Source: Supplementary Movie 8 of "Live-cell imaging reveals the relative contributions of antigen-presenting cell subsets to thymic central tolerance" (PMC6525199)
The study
The authors use two-photon microscopy of live mouse thymic slices to follow thymocytes, their calcium signalling and their position relative to two kinds of antigen-presenting cell, dendritic cells (DCs) and AIRE+ medullary thymic epithelial cells (mTECs).

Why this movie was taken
Most slices in the study label only one of these cell types; here both are labelled. OT-II CD4 single-positive thymocytes (T-cell receptor specific for an ovalbumin peptide), loaded with CMTPX and the calcium dye Indo1AM, were placed on a CD11c-mCherry x Aire-EGFP slice with 100 nM added ovalbumin peptide. DCs are shown yellow, AIRE+ mTECs green. Thymocytes are pseudocoloured by Indo1 ratio (scale 0 to 2; purple low, white high calcium). Lines are thymocyte tracks, coloured by time. Single panel, maximum projection through 40 µm, one image every 15 s for 15 min; clock at lower right. White scale bar, length not given in the text available.

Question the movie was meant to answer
How do the thymocytes move, what is their calcium level, and where are they relative to the two labelled cell types?

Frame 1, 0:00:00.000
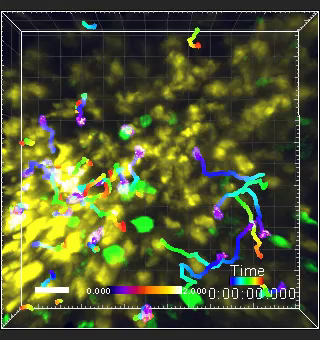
This is medulla in a living thymic slice, where CD4 single-positive thymocytes are tested for self-reactivity. They normally crawl from one antigen-presenting cell to the next, sampling peptide on MHC class II. AIRE+ mTECs express tissue-restricted self-antigens, and DCs present antigen they acquire or make themselves. Strong T-cell receptor binding releases stored calcium and opens plasma-membrane channels, and in other slices cognate peptide brings a fast calcium rise and migratory arrest [PMC3660248], an early step toward deletion or regulatory T-cell fate. Added ovalbumin peptide can load MHC class II on either cell type, so the movie asks where OT-II cells meet it and how they respond.

DCs form a dense cluster on one side and a looser network elsewhere, while AIRE+ mTECs are sparser, separate bodies, some lying among the DCs. The thymocytes away from the cluster mostly have low Indo1 ratios; several within it, and a few overlapping AIRE+ mTECs, look paler. That is not yet evidence of signalling, because the signals blend: a low-ratio thymocyte turns pale wherever it overlaps a DC, an mTEC or a drawn track, and only its uncovered parts report calcium. The tracks, already drawn ahead of the cells, show long paths in the sparser region and many short or looping ones near the cluster, consistent with confinement by antigen but not proof of it.

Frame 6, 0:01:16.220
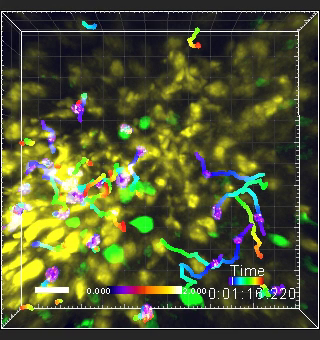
The OT-II thymocytes now behave in two ways: some keep scanning, while others stay beside antigen-presenting cells. In the sparser region, several low-ratio cells crawl a body length or more in 76 s, and one near an AIRE+ mTEC moves away without a clear calcium rise. This fits brief sampling with too little receptor signal to stop them, although a neighbour there barely moves at a similarly low ratio, so low calcium does not guarantee travel.

By contrast, the thymocyte overlapping an isolated AIRE+ mTEC stays put, the clearest candidate for a lasting mTEC contact. Its palest part lies over the mTEC, while its uncovered rim is mixed and little higher than in the scanning cells, so sustained calcium entry is possible but not shown. A second slides partly off its mTEC and shows more low-ratio area as it does, which fits loss of overlap at least as well as waning signalling. Within the DC cluster, several thymocytes with mixed ratios remain nearly in place, and one at its edge rounds up from an elongated shape, probably a pause in crawling.

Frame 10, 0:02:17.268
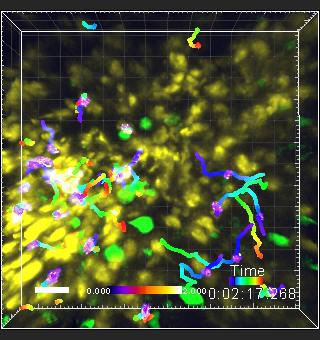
The split between scanning and retained OT-II thymocytes persists, so the retained cells are probably held by contact rather than caught in a momentary pause. In the sparser region, three low-ratio cells keep crawling while two neighbours barely shift at similar ratios. The thymocyte on the isolated AIRE+ mTEC still holds its place with a mixed-ratio rim, so that contact has probably lasted more than two minutes.

The thymocyte partly off the other mTEC slides further toward neighbouring DCs and pales where it overlaps them, so its calcium cannot be judged. Close by, a thymocyte that had rested among DCs since the start stretches out and sets off toward the same mTEC at a low ratio. Its pause was therefore reversible, probably sampling without enough signal to hold it.

Pale area broadens inside the DC cluster as thymocytes slide over bright DCs, which overlap alone would produce. A low-ratio thymocyte crawls to the cluster's edge and shows paler patches only on arrival over DCs, so a calcium response there is possible but unproven. Nearby, an elongated profile replaces a rounder one, either a cell spreading or two overlapping.

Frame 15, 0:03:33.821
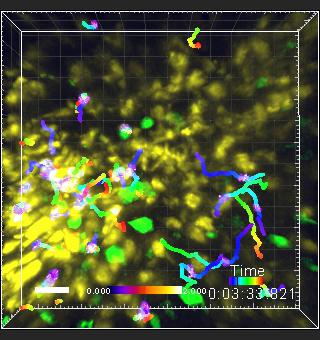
One OT-II thymocyte gives the clearest calcium response so far. Beside an AIRE+ mTEC and neighbouring DCs, it shortens from an elongated to a compact form, and high ratio appears abruptly over most of its uncovered rim in the last 15 s, above dim tissue where overlap adds little. This fits receptor triggering that opens calcium channels and stops crawling, but which cell presents the peptide is unclear. Its track, drawn ahead, stays near this spot, so a lasting arrest is plausible.

The elongated profile at the DC cluster contracts inward and becomes rounder and paler, most simply one cell crawling in over brighter DCs. The cell I suspected of starting a response at the cluster's edge drops out of view, so that idea remains untested.

Elsewhere, thymocytes are still searching. In the sparser region, a nearly stationary one resumes crawling without a sustained calcium rise, suggesting that its pause was only brief sampling, and the one that left its resting place among DCs keeps heading for the other mTEC at a low ratio. The thymocyte on the isolated mTEC remains held.

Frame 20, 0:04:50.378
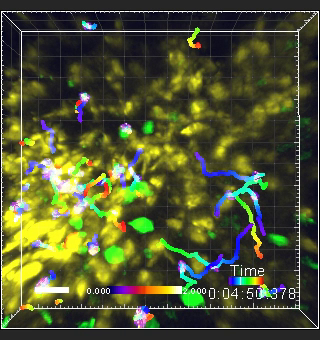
The compact OT-II thymocyte between an AIRE+ mTEC and neighbouring DCs is staying, which strengthens the case for antigen-driven arrest. It shifts only slightly over 76 s and keeps a mostly high-ratio rim, so its earlier rise was not a one-frame flicker. Continued calcium entry probably helps hold it there, though either cell type could be presenting the peptide. The thymocyte on the isolated mTEC likewise stays, with its mixed rim largely unchanged.

Other thymocytes are still searching. In the sparser region, low-ratio cells keep crawling at different speeds, and two close in on the same crossing of paths without a sustained rise, so nearness to another thymocyte does not look like a trigger. At the DC cluster, one elongated thymocyte slides inward along its edge, pale where it covers DCs. Another works toward a neighbouring mTEC and keeps low ratios wherever nothing overlaps it, so its crawling goes with low calcium and its pale areas need not be signalling.

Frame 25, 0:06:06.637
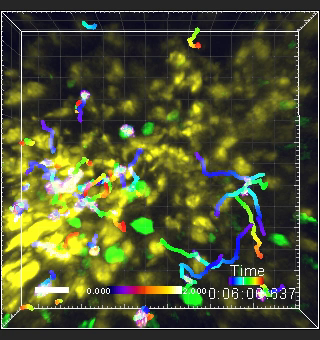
A scanning OT-II thymocyte has now reached an AIRE+ mTEC. The cell that set off from the DCs has crawled three to four body lengths in a little over 3 min at low ratio, meets the mTEC near 5:20, and moves onto it over the next 45 s. It is pale only where it covers the mTEC or its track, so recognition is untested; whether it leaves will show whether this mTEC holds it.

The compact thymocyte between the other AIRE+ mTEC and DCs stays put with its uncovered rim still mostly high, which favours continued calcium entry, possibly in bursts, over a fading signal. The thymocyte on the isolated mTEC settles more fully over it, so this contact has probably lasted six minutes. At the lower part of the DC cluster, one thymocyte creeps inward over neighbouring DCs and stretches out. It turns almost wholly pale, but only as it moves over bright DCs, so no calcium rise can be read.

In the sparser region, two low-ratio thymocytes meet at the crossing without a clear rise, further evidence that thymocyte contact alone is not the trigger. Another crawls toward a third mTEC; its pallor follows its track.

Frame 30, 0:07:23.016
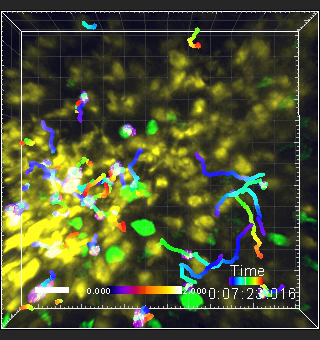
Within the DC cluster, some OT-II thymocytes are settling while others move on, so touching a DC does not always hold a cell. The stretched thymocyte at the lower part of the cluster draws in its length and becomes compact over the same DCs, probably a pause in crawling; its calcium stays unreadable against them.

Higher in the cluster, an elongated profile resolves into two cells: one stays, and the other crawls out toward neighbouring mTECs with clear low-ratio areas. The largest pale profile likewise becomes compact as a smaller mixed-ratio body separates, so its earlier size came partly from overlapping cells.

The recent arrival on an mTEC now only shifts within it, a first sign that it is held. The compact thymocyte between the other mTEC and DCs keeps its mostly high-ratio rim. The thymocyte on the isolated mTEC shows a low-ratio margin and stays attached. In the sparser region, one thymocyte leaves the crossing, while the cell approaching an mTEC reaches its edge, advancing only slightly. Contact is now plausible, but arrest is not established.

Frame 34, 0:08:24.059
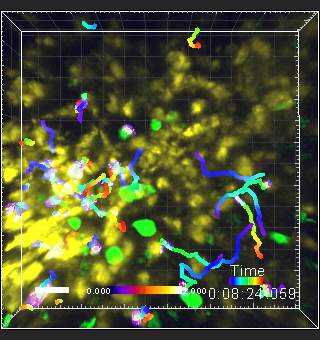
One retained OT-II thymocyte keeps its place while its calcium appears to fall, so a lasting contact need not give a steady signal. The compact cell between the AIRE+ mTEC and DCs almost drops from view for about 30 s, then returns with low ratio over about half of its uncovered rim, which had been nearly all high until then. Calcium may be falling between bursts, although a shift in depth, or a different cell rising into the same spot, could look similar.

The thymocyte on the isolated mTEC remains held. The recent arrival on the other mTEC creeps about half a body length across it without leaving, so confinement there is becoming plausible. The largest pale profile in the DC cluster separates into two bodies: the upper has a low-ratio margin, and the lower merges with the DC signal, so much of its pallor was probably overlap. The cell heading from the cluster toward mTECs stalls and is almost hidden.

Search continues in the sparser region. A low-ratio thymocyte lingers, then crawls to a DC; its uncovered edge stays low on arrival, so there is no sign of triggering yet. The thymocyte at the third mTEC's edge stays there.

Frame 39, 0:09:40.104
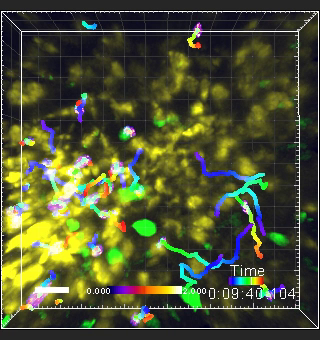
OT-II thymocytes around the DC cluster stay near their contacts while showing clear low-ratio areas, so retention here does not require a high ratio at every moment. The thymocyte between the AIRE+ mTEC and DCs is the best case: it barely moves with only about half of its uncovered rim high, well below its earlier level. In the cluster, the upper bright body gives way to a low-ratio-rimmed thymocyte, so some of its former pallor was overlap. Lower down, one thymocyte elongates in place at mixed ratio. The cell that had headed toward mTECs remains stalled, partly hidden, at the cluster's outer edge.

The thymocyte on the isolated mTEC holds its place, and the one that crawled onto the other mTEC has now stayed on it for more than four minutes, drifting less than a body length, consistent with contact that confines it. The recent arrival at a DC in the sparser region also stays, mostly low in ratio, so any hold there is not backed by a calcium rise.

The cell at the third mTEC's edge is lost from view, so arrest there is unproven. Elsewhere, an elongated thymocyte resumes crawling away from the crossing, low in ratio wherever its track does not cover it.

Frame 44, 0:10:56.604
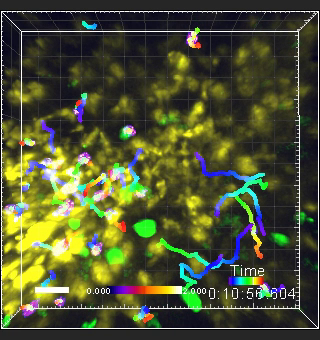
The OT-II thymocytes in the DC cluster are confined more than frozen: several creep short distances among neighbouring DCs. In an earlier AIRE-dependent model, autoreactive medullary thymocytes likewise stayed motile in confined zones, touching DC after DC (described in PMC3660248), so weak, repeated contacts could explain this. The upper low-ratio-rimmed thymocyte becomes compact and inches outward, exposing its trail, and the one stalled at the outer edge edges forward again.

The thymocyte on the isolated mTEC and the one between an mTEC and DCs stay in place, the latter still with a mixed rim. The thymocyte on the other mTEC shifts only slightly, so all three contacts still look stable. The recent arrival at a DC in the sparser region drops out of view after about another 30 s, so I cannot claim lasting arrest there.

Scanning continues: the thymocyte leaving the crossing keeps crawling at low ratio, pale only where it lies on its track. Another, in the upper sparse region, shortens and rounds as it advances, perhaps pausing.

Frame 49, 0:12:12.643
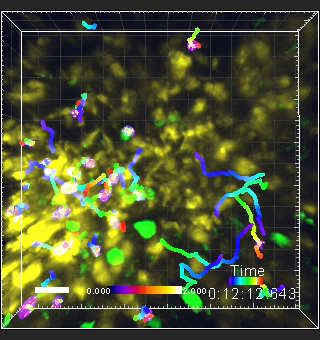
The OT-II thymocytes near DCs still creep, so antigen contact seems to slow and confine them rather than lock them in place. At the cluster's outer edge, the thymocyte that left the deeper cluster minutes ago moves about another body length toward a neighbouring AIRE+ mTEC, mostly in the second half of the interval. It looks pale, but it is crossing bright DCs, so I cannot say it is signalling as it goes. The upper thymocyte inches outward again and swaps much of its low-ratio rim for intermediate to high values, also on parts free of its track, probably a modest calcium rise. Deeper in, another slides slightly at mixed ratio, so calcium is not visibly changing in step across the cluster.

The thymocytes on the isolated mTEC and between an mTEC and DCs remain held, as does the one on the other mTEC, which has now stayed almost seven minutes.

In the sparser region, the cell beyond the crossing crawls past an mTEC without stopping; its uncovered parts stay mostly low, so this looks like sampling without triggering. The rounded upper thymocyte takes one short step and then stays compact, supporting a pause, though its mixed ratio shows no clear calcium trigger.

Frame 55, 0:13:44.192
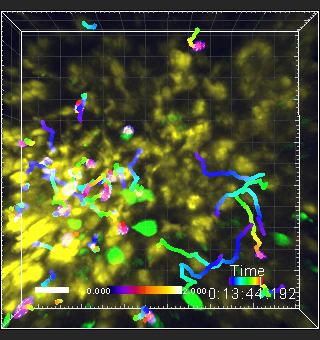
One long-held OT-II thymocyte is probably coming loose or going out of depth. The cell between the AIRE+ mTEC and DCs is lost from its spot after about 12:43, and only a small pale remnant beside it is left, too small to read its calcium. It had stayed for more than nine minutes since it became compact, so even a contact that began with a clear calcium rise need not be permanent.

The thymocyte at the DC cluster's outer edge shortens and creeps to beside the neighbouring AIRE+ mTEC. It looks less pale once it is off the bright DCs, which loss of overlap can explain, and no fresh rise appears as it nears the mTEC. At the lower part of the cluster, the pale thymocyte shifts and shrinks, still over DCs.

The thymocytes on the isolated mTEC and on the other mTEC keep their places, the second fading near the end.

In the sparser region, the upper thymocyte inches onward, and the one past the mTEC advances about a body length late in the interval. Both look less pale, but they now lie on different parts of their tracks and their uncovered parts barely change, consistent with scanning without triggering rather than a calcium fall.

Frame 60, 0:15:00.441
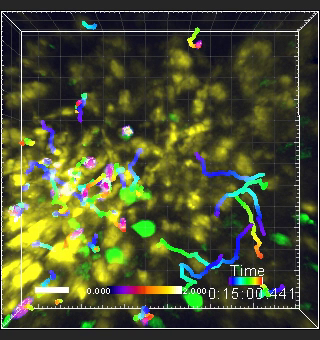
The OT-II thymocytes end the movie in different states, with the longest contacts on AIRE+ mTECs. The thymocyte on the isolated mTEC still holds its place after about 15 min, consistent with an mTEC presenting enough ovalbumin peptide to retain it, though its uncovered rim never shows a clear, sustained calcium rise. The one that crawled onto the other mTEC is last seen there near 14:30, after about nine minutes with little net movement, then drops from view. The one between an mTEC and DCs loses its last pale remnant, so that contact has ended or the cell has gone out of depth.

At the lower part of the DC cluster, the pale thymocyte stretches, creeps outward about a body length and shows more low-ratio area as it leaves the bright DCs. It has regained motility, but loss of overlap is the simplest reason for its change in ratio. Higher up, another elongates while a neighbour stays put; their uncovered parts do not clearly change, so no calcium fall is established.

The thymocyte near the outer mTEC pulls back slightly without a clear rise. In the sparser region, one pauses at mixed to low ratio, while the cell past the mTEC drops from view.

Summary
In the thymic medulla, CD4 thymocytes crawl between antigen-presenting cells and test their receptors. Strong binding raises calcium and, in other work, can arrest them [PMC3660248]. With ovalbumin peptide added, the OT-II thymocytes differed from the start: several low-ratio cells took long paths through the sparser region, while others stayed near the DC cluster or AIRE+ mTECs. One thymocyte remained on an isolated mTEC for about 15 min. A second left DCs near 2:17, crawled three to four body lengths at low ratio, reached another mTEC near 5:20 and stayed on it until about 14:30. A third, between an mTEC and DCs, became compact as its ratio rose abruptly near 3:34, kept a mostly high rim until 7:23, fell to a mixed ratio by about 8:09 without leaving, and was lost from its spot after about 12:43. Others crept among DCs, and several left view, so most final outcomes are unknown.

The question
Partly. The thymocytes scan, creep within a small area or hold one position. Low-ratio scanning is clear in the sparser region throughout. Retention is seen at mTECs (0:00 to 15:00, and 5:20 to 14:30) and among DCs. Calcium is harder to judge, because blended signals make a low-ratio thymocyte look pale wherever it overlaps a DC, an mTEC or a track. Read only on uncovered parts, the thymocyte between the mTEC and DCs is the clearest responder (3:34), and one near the upper DC cluster probably shows a modest rise (12:13). The cell on the isolated mTEC differs little from scanners. The movie's legend reports raised calcium in most imaged cells, which this display cannot confirm. The 40 µm projection cannot prove contact, and this one field cannot rank DCs against mTECs.

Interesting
Calcium and retention seemed loosely coupled: one thymocyte stayed several minutes after its high ratio fell. Adhesion may outlast each calcium burst. Moderate to low confidence, because it rests on one cell that was nearly lost from view as the ratio fell. Single-plane, 3D-segmented ratios, with MHC class II or integrin blockade during contact, would test this.

In the sparser region, several thymocyte paths converged on one crossing, although cells meeting there showed no clear calcium rise. Unlabelled stroma or a local chemokine might guide them. The convergence is visible, but guidance is a guess, since the paths could cross by chance or at different depths. Labelling stroma, comparing 3D tracks with simulated ones and blocking CCR7 or CCR4 would test it.

Although peptide was added to the slice, responses were uneven: one thymocyte crawled past an mTEC while others stayed on theirs. MHC class II level or peptide access may set local thresholds. Low to moderate confidence from one field. Mapping MHC class II, titrating peptide and imaging without peptide would separate these from existing differences.

